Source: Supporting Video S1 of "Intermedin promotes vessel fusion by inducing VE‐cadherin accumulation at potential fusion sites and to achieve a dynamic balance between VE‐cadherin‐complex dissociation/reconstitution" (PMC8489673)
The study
The authors ask how the peptide intermedin (IMD) affects the joining of blood vessels, and how the endothelial junction protein VE-cadherin (VEC) is handled inside cells. Part of the work uses cultured human umbilical vein endothelial cells (HUVECs) carrying fluorescent VEC and a fluorescent small GTPase, Rab4 or Rab11, which are linked to membrane-protein recycling.

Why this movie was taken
Fixed, stained cells give only a snapshot, so living cells were filmed. HUVECs were transduced with lentiviruses for mCherry-VEC (red) and an eGFP-tagged wild-type Rab (green); overlap looks yellow. From the order in the text, this is most likely Rab4 without added IMD; the file's caption does not say so. Single panel, inverted confocal microscope, one image every 15 s; frames are repeated in the file. Scale bar 10 µm. The authors added a white arrow and the label "start at 0'0"" to the first frame. Cell outlines are not marked.

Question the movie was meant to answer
How are the red and green signals arranged relative to each other in living cells, and what, if anything, changes in their positions over time?

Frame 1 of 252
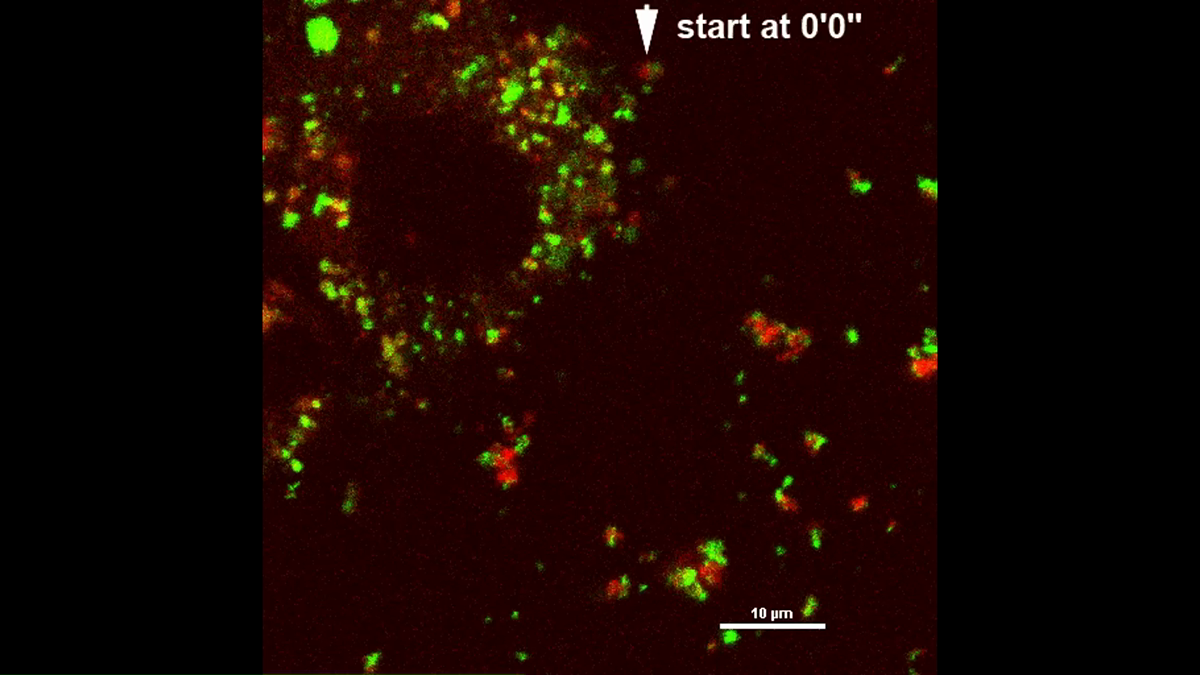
VE-cadherin (VEC) joins neighbouring endothelial cells by binding VEC on the next cell, and its amount at the junction depends on traffic: cells take VEC in by endocytosis, then degrade it or return it to the membrane. Rab GTPases organise that sorting on endosome membranes; in other cells Rab4 is tied to fast return from early endosomes and Rab11 to slower return through perinuclear recycling endosomes. This movie asks whether VEC and the Rab, probably Rab4 without added IMD, share compartments and travel together.

At the start, both proteins sit mostly in discrete endosome-like bodies, around 1 µm across or smaller, and no continuous VEC junction is evident in this optical plane. The bodies crowd around an empty oval about 17 µm wide, most likely the nucleus, as expected where recycling and late endosomes gather; sparser ones lie farther out, in this cell or its neighbours. Some bodies carry both proteins, but many peripheral clusters hold VEC-rich and Rab-rich patches side by side. That fits separate domains on one endosome or vesicles docked together, although movement between channel scans could also offset them. The arrowed VEC-bearing body, with weaker Rab beside it, lies just outside the perinuclear crowd. One frame cannot show its direction, or whether its VEC is being recycled or degraded.

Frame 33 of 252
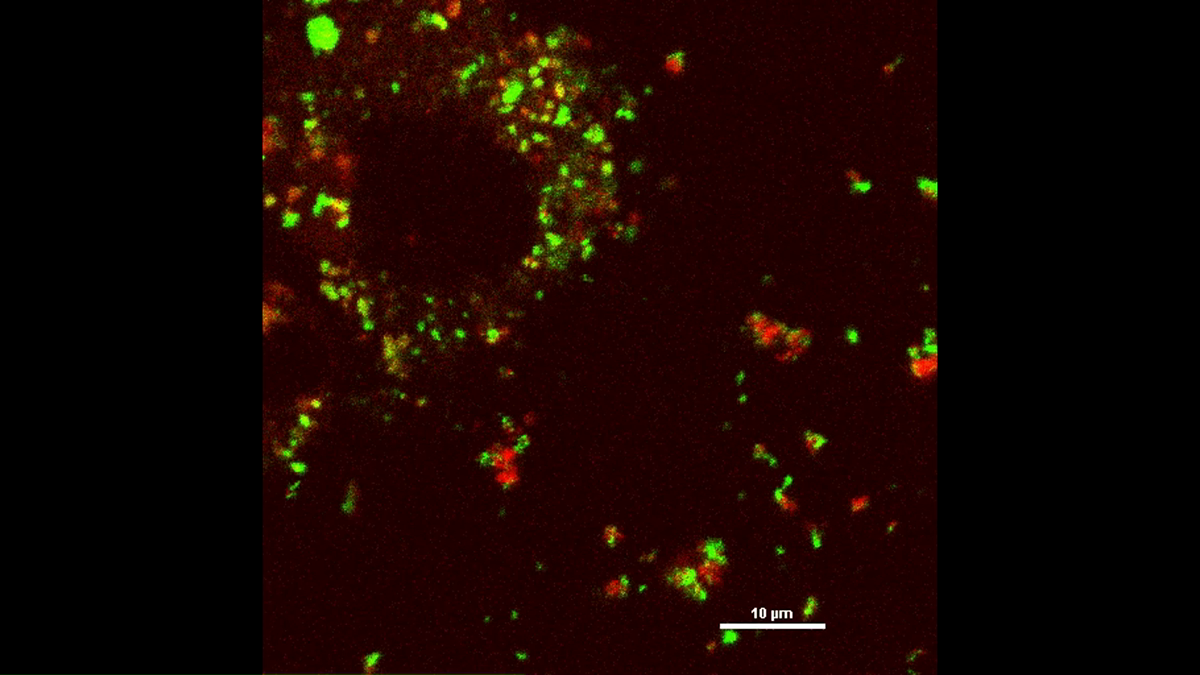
The arrowed VEC-bearing body moves outward from the perinuclear crowd while Rab-positive membrane stays attached to its side. It covers about 2.5–3 µm net in two visible steps that change heading; allowing for repeated frames, that is probably about 30 s. Because VEC and Rab shift together and remain adjacent, they are more likely two domains of one endosome, or tethered vesicles, than a chance overlap. This also weakens the idea that scan offset explains this pair.

A net average near 0.1 µm/s, with changes of direction, would fit intermittent motor-driven transport, probably on microtubules, although 15 s sampling hides pauses and reversals. The body's VEC looks much brighter after the second step, more likely because it rose into the focal plane than because it gained cargo so quickly.

Nearly everything else holds position: large peripheral clusters keep their side-by-side arrangement, and small Rab bodies beside the nucleus only jostle. Outward travel is compatible with recycling, but no delivery to a junction is visible.

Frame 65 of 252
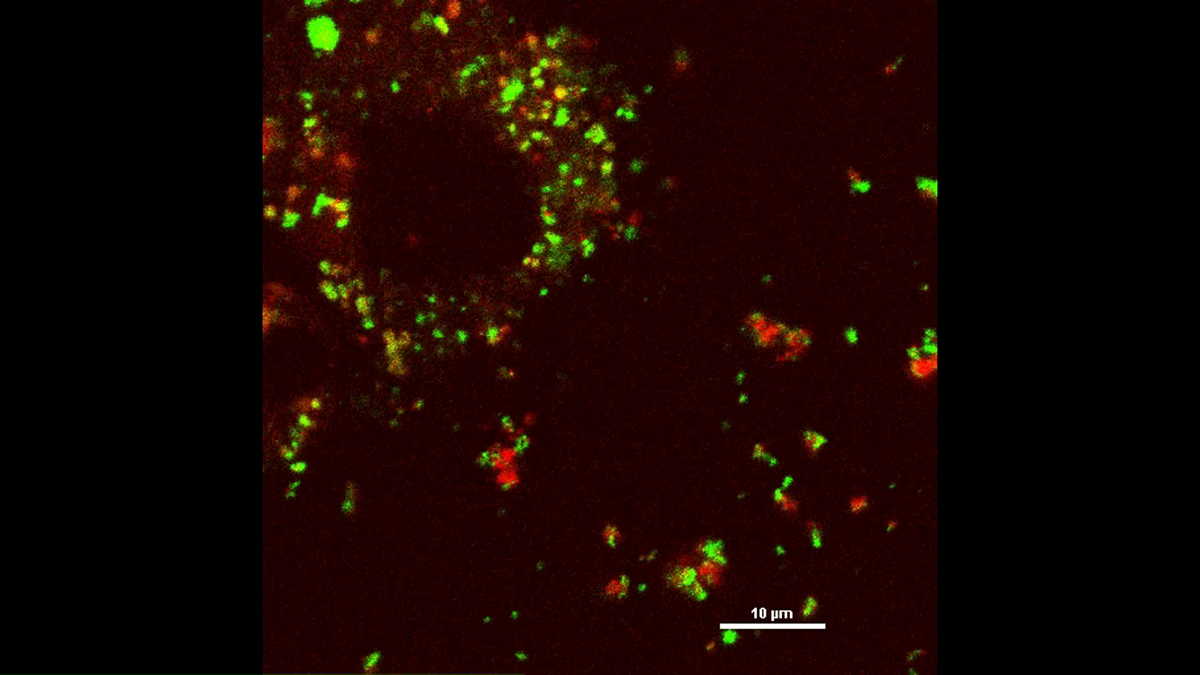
The arrowed VEC-bearing endosome stops making outward progress and shuttles locally for about 75 s. It shifts slightly outward, swings sideways about 1.5 µm along the edge of the perinuclear crowd, then returns, ending less than 1 µm from where it began and hardly farther from the nucleus. Such reversals would fit opposing motors, a loose tether or local thermal jostling, though this movie cannot tell them apart.

Rab-positive membrane stays beside the VEC at every position, always on the half facing away from the nucleus, but it swings through roughly 70° around it. The pair may therefore be turning or remodelling without coming apart. Both signals fade by the end, more likely because the body leaves focus than because cargo is lost or delivered.

Large peripheral clusters keep their adjoining VEC-rich and Rab-rich patches, and perinuclear bodies only jostle, typically by about 0.1 µm between images. Stable association therefore extends beyond the moving endosome, but recycling to a junction remains unseen.

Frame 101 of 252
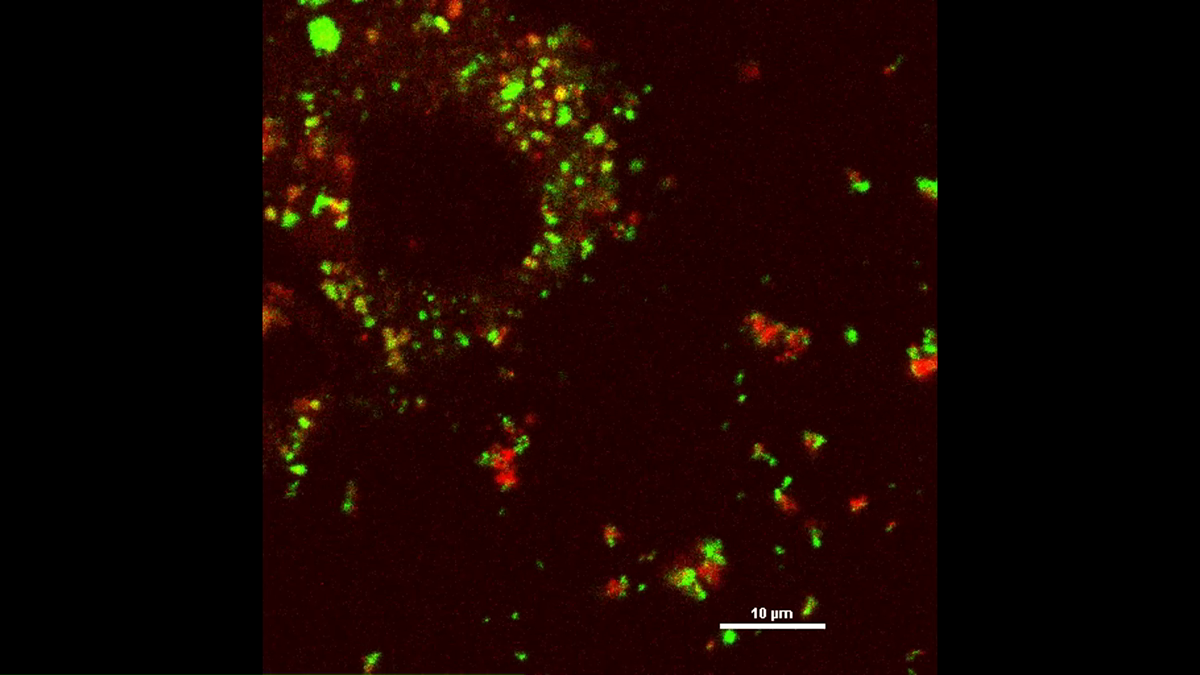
The arrowed VEC-bearing endosome resumes outward transport, ending about 6.5 µm farther from the perinuclear crowd. It advances roughly 3 µm, falters and slips back slightly, then makes two outward steps of about 2 µm each. If each distinct position represents 15 s, those last steps average about 0.13 µm/s. Together with the earlier shuttling, this fits intermittent motor-driven travel, probably along microtubules, better than free diffusion; the tracks and motors are unlabelled.

Both signals brighten again as it moves off, supporting the earlier reading that the body had left focus rather than lost its cargo. Rab almost disappears during the pause, returns beside VEC, then is very weak at the end, where VEC dominates. Because Rab came back once, its final dimness more likely reflects rotation or focus than separation, though Rab release is possible.

Most other bodies, including the large mixed clusters, stay in place, so long-range movement is selective. The endosome is heading away from the nucleus, but no junctional delivery is visible.

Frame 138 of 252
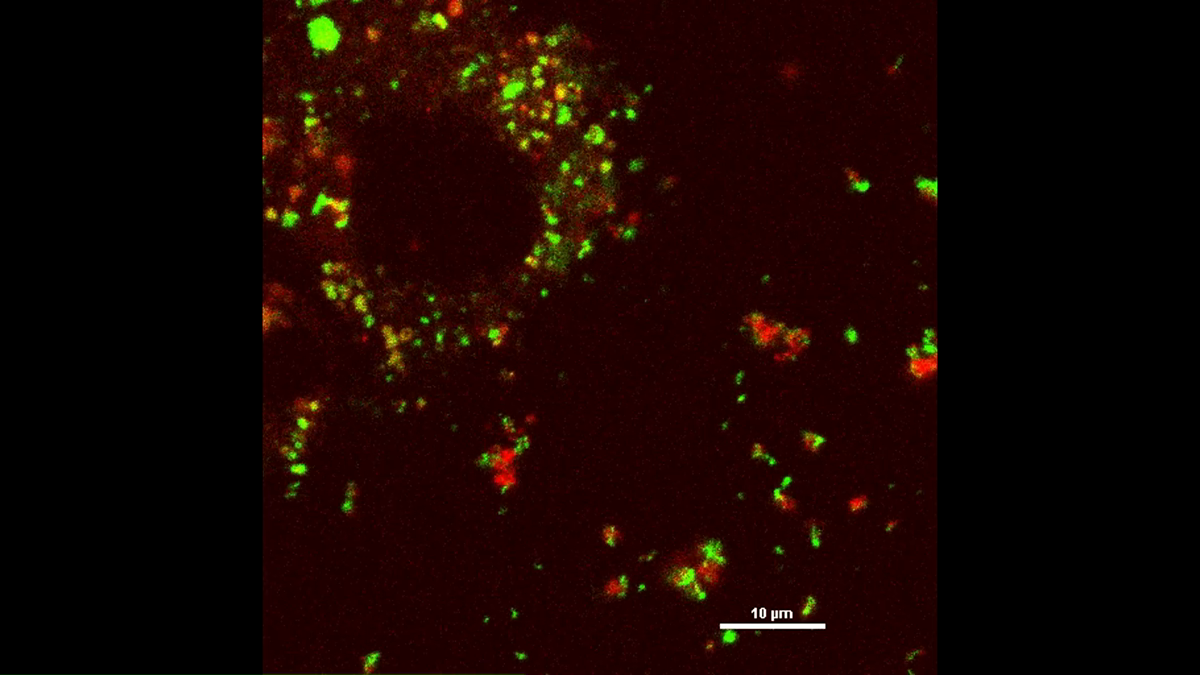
The VEC-bearing endosome stalls again, then probably makes its fastest move so far. For about a minute it wanders within roughly 1 µm without net progress. Rab signal reappears with VEC during this stall, which supports the earlier view that its dimness reflected focus or rotation rather than release. Both then fade together until only a trace of VEC remains at the same place. In the next image a faint, VEC-dominated body lies about 3.3 µm away, farther from the nucleus, most likely the same endosome returning to focus, although the fading leaves its identity inferred. If so, it averaged about 0.2 µm/s over that 15 s, which would fit a burst of motor transport. Rab is barely detectable at the new position, so separation remains possible.

Perinuclear bodies only jostle, and the large peripheral clusters keep their adjoining VEC-rich and Rab-rich patches. That stability suggests most shared compartments are held in place or move too little to register here. VEC delivery to a junction is still not seen.

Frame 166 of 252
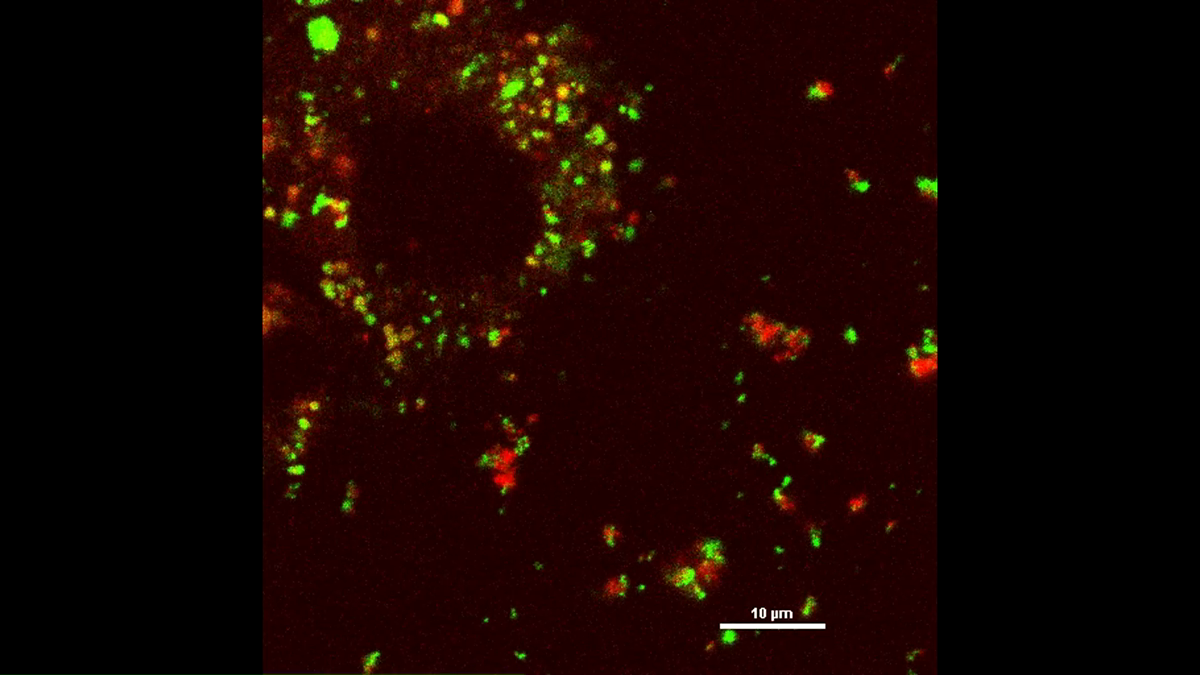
The VEC-bearing endosome moves on with Rab-positive membrane once more clearly beside its VEC, which argues against the lasting separation left open earlier. At first its VEC is diffuse and Rab barely detectable. Rab then reappears next to VEC, and both sharpen into a compact, two-part body. Because they sharpen together, the body most likely came back into focus, perhaps rotating as well, although fresh Rab recruitment cannot be excluded. Its return as a VEC–Rab pair also strengthens the inference that this is the same endosome.

Over about a minute the endosome drifts about 2 µm, swings back roughly 1.5 µm sideways, then jumps about 2.5 µm, finishing some 3.6 µm from its start and about 2.5 µm farther from the nucleus. The jump averages about 0.16 µm/s over 15 s, within the range of its earlier moves and again compatible with intermittent motor transport. Rab lies on the nucleus-facing side at the end, having been mostly on the outward side early on, so it is not a fixed leading or trailing domain.

The large clusters and perinuclear bodies remain in place, and no junctional delivery is visible.

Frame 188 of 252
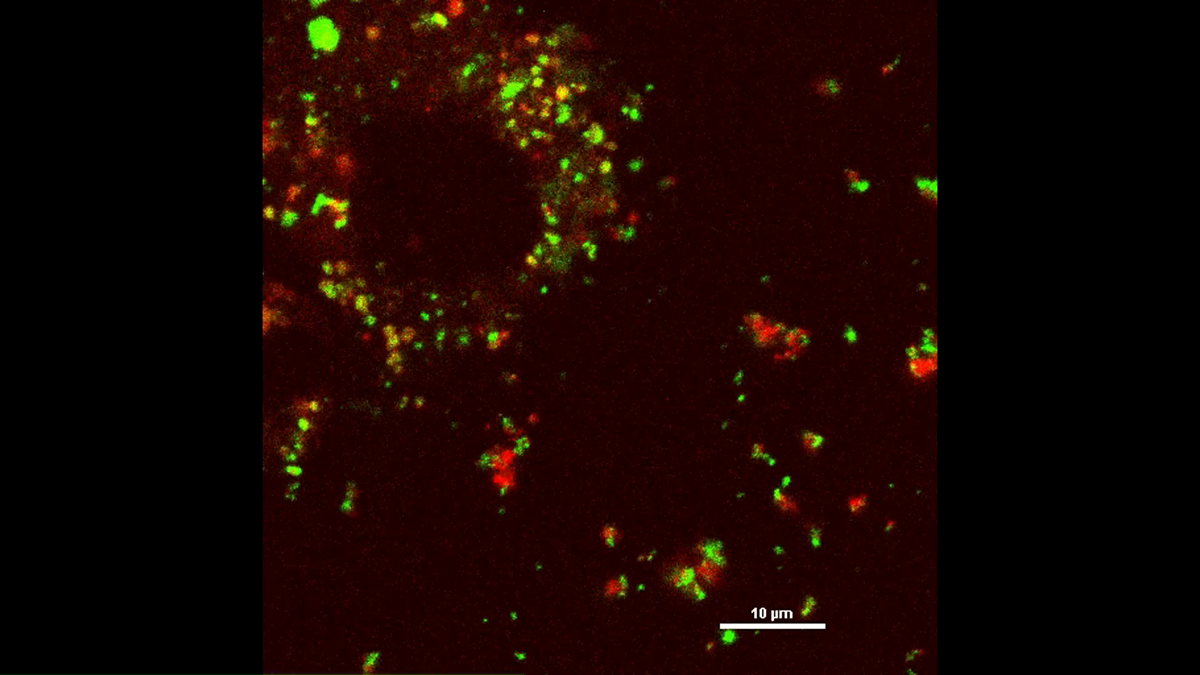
The VEC-bearing endosome stalls again and turns over while Rab-positive membrane stays next to its VEC. It first moves about 1.7 µm outward with both signals strong, then falls back about 1.2 µm and stays nearly in place, ending less than 1 µm from where it began. Rab goes from the nucleus-facing side, round one flank, to the side away from the nucleus. That sequence is most simply explained by rotation of one two-domain endosome or a tethered pair, though remodelling is possible. It also supports the earlier caution that Rab does not mark a fixed trailing domain.

VEC and Rab dim and blur together during the fallback, so the body has probably left focus again; neither cargo delivery nor Rab release is needed to explain it. The short advance and reversal resemble its earlier stalls, probably reflecting opposing motors or a loose tether.

The perinuclear bodies and large mixed clusters hold their arrangement.

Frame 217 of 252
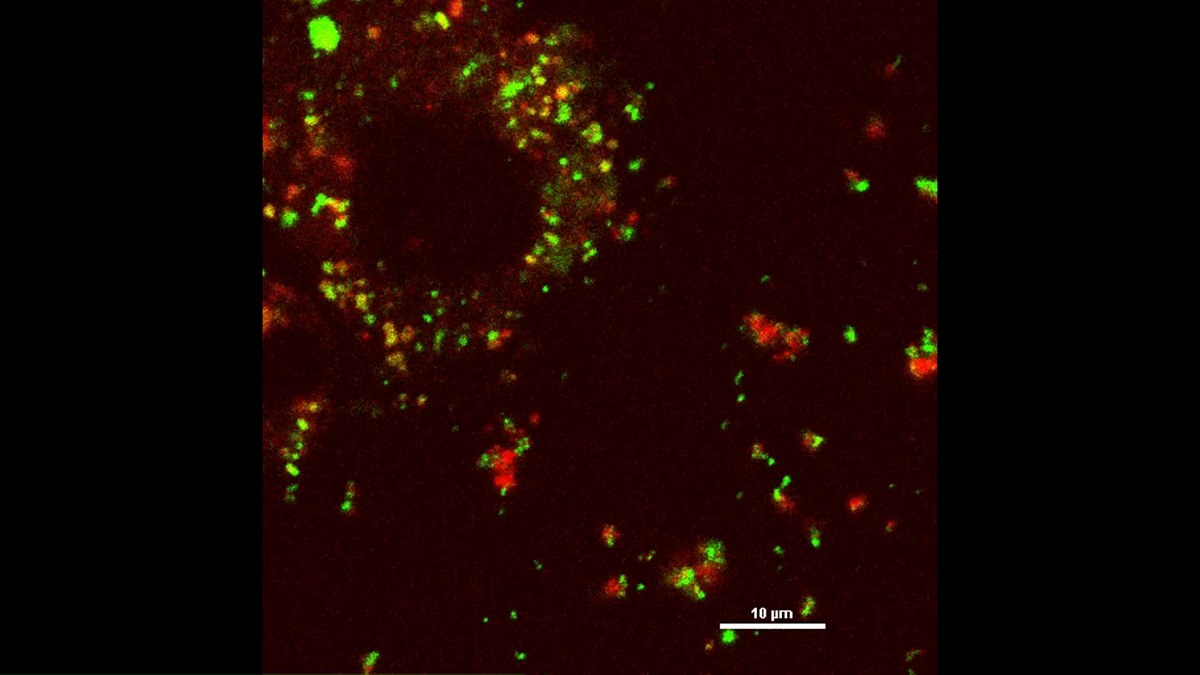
The VEC-bearing endosome leaves its stall and probably makes another run, ending about 6 µm from where it began and roughly 4 µm farther from the nucleus after about a minute. While still visible, it shifts about 1.9 µm with Rab-positive membrane beside its VEC, then turns and moves about 1.6 µm as both signals fade, leaving only a faint VEC haze. It then all but disappears for one image, and a VEC-dominated body emerges about 3.7 µm from the haze, most likely the same endosome returning to focus, though the gap leaves identity inferred. That last displacement, over about 30 s, averages about 0.12 µm/s, again compatible with intermittent motor transport.

Rab returns with it: weak, but distinct and set about 0.6 µm to one flank of the VEC. VEC and Rab fading and reappearing together supports one coupled body passing through the focal plane, and argues against lasting separation. Nearby VEC–Rab pairs, the large clusters and the perinuclear bodies hold their places, so long-range movement remains selective. VEC delivery to a junction is still not seen.

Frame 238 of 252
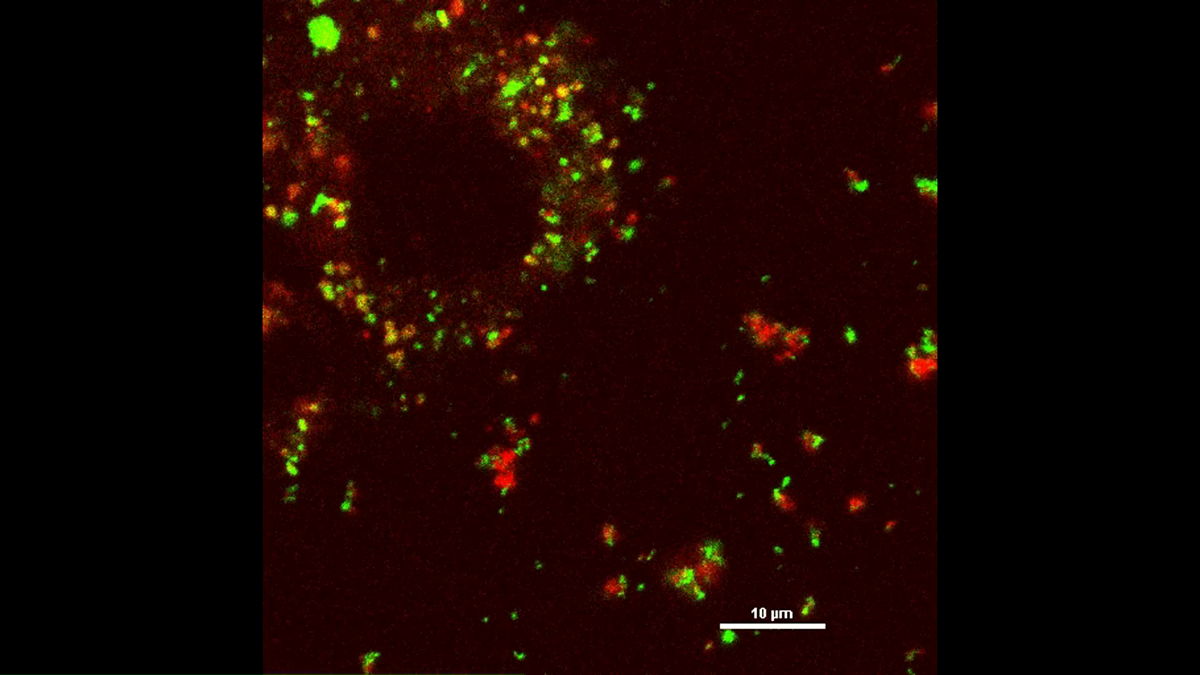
The VEC-bearing endosome makes another outward run, heading steadily away from the nucleus for about 5.5 µm until it meets the edge of the field. It advances about 0.7 µm, then about 3 µm, then at least 2 µm, with little change of heading. The last two steps average about 0.17 µm/s over 30 s, a minimum because the edge cuts the body off. That persistence would fit motor-driven travel, probably on a microtubule. VEC and Rab almost vanish after the first step, and VEC brightens by the end, most likely through focus.

Midway, Rab is spread over the VEC itself as well as over a faint Rab body that already occupied a spot about 1.8 µm away and stays there as VEC moves past. The Rab over the VEC leaves with it, so the travelling partner most likely came back into view rather than VEC merely meeting a bystander. At the end Rab appears against the outward side of the VEC, at a place that held none before, although the edge hides most of it.

The large mixed clusters, other VEC–Rab pairs and perinuclear bodies hold their places. The endosome's destination, and whether its VEC reaches a junction, are still not seen.

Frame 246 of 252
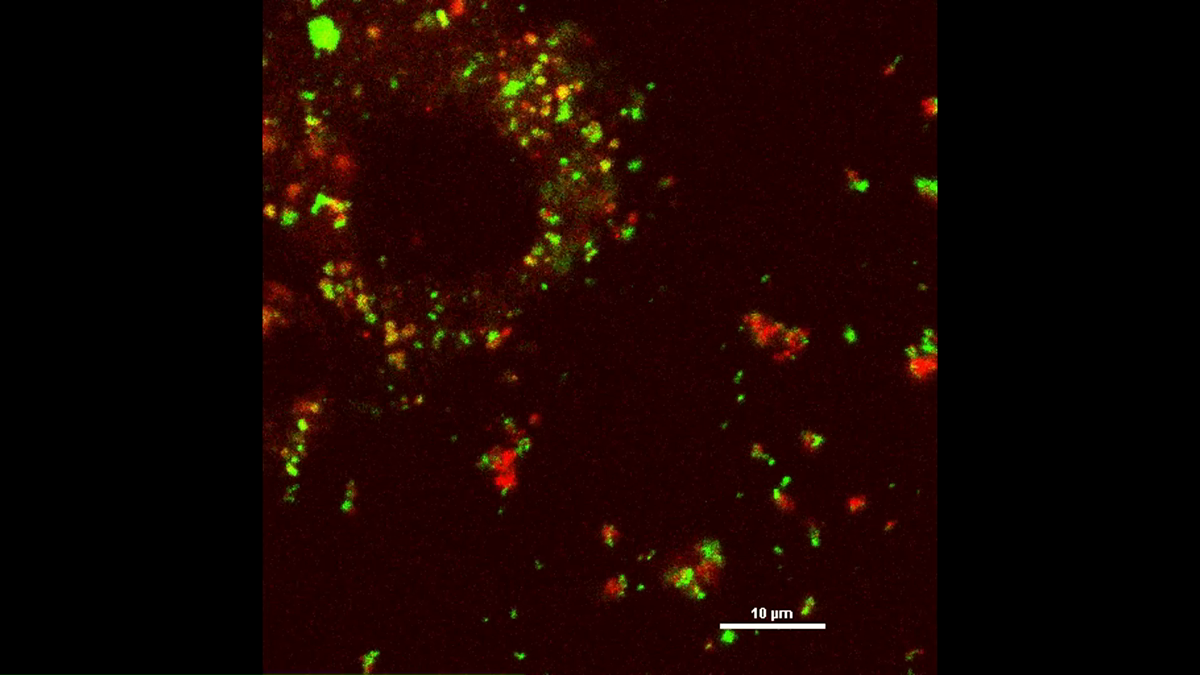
The VEC-bearing endosome pauses after its long run, and Rab is now clearly bright against its VEC. The part still in view shifts less than 0.5 µm at the field edge, compared with about 2 µm or more in each of its last two steps, so transport has probably stalled for at least one 15 s interval. VEC becomes brighter and more compact, and Rab on the side away from the nucleus brightens with it. Since both sharpen together, a return to focus, perhaps with rotation, is the likeliest cause. That spot held no Rab until the VEC arrived, so the Rab most likely belongs to the travelling pair, which again argues against lasting separation. Still, the field edge cuts the body off, so a neighbour just outside, or newly recruited Rab, cannot be ruled out.

The large mixed clusters, other VEC–Rab pairs and perinuclear bodies hold their places. The pause cannot be read as arrival: no junction is evident here, and VEC delivery is still not seen.

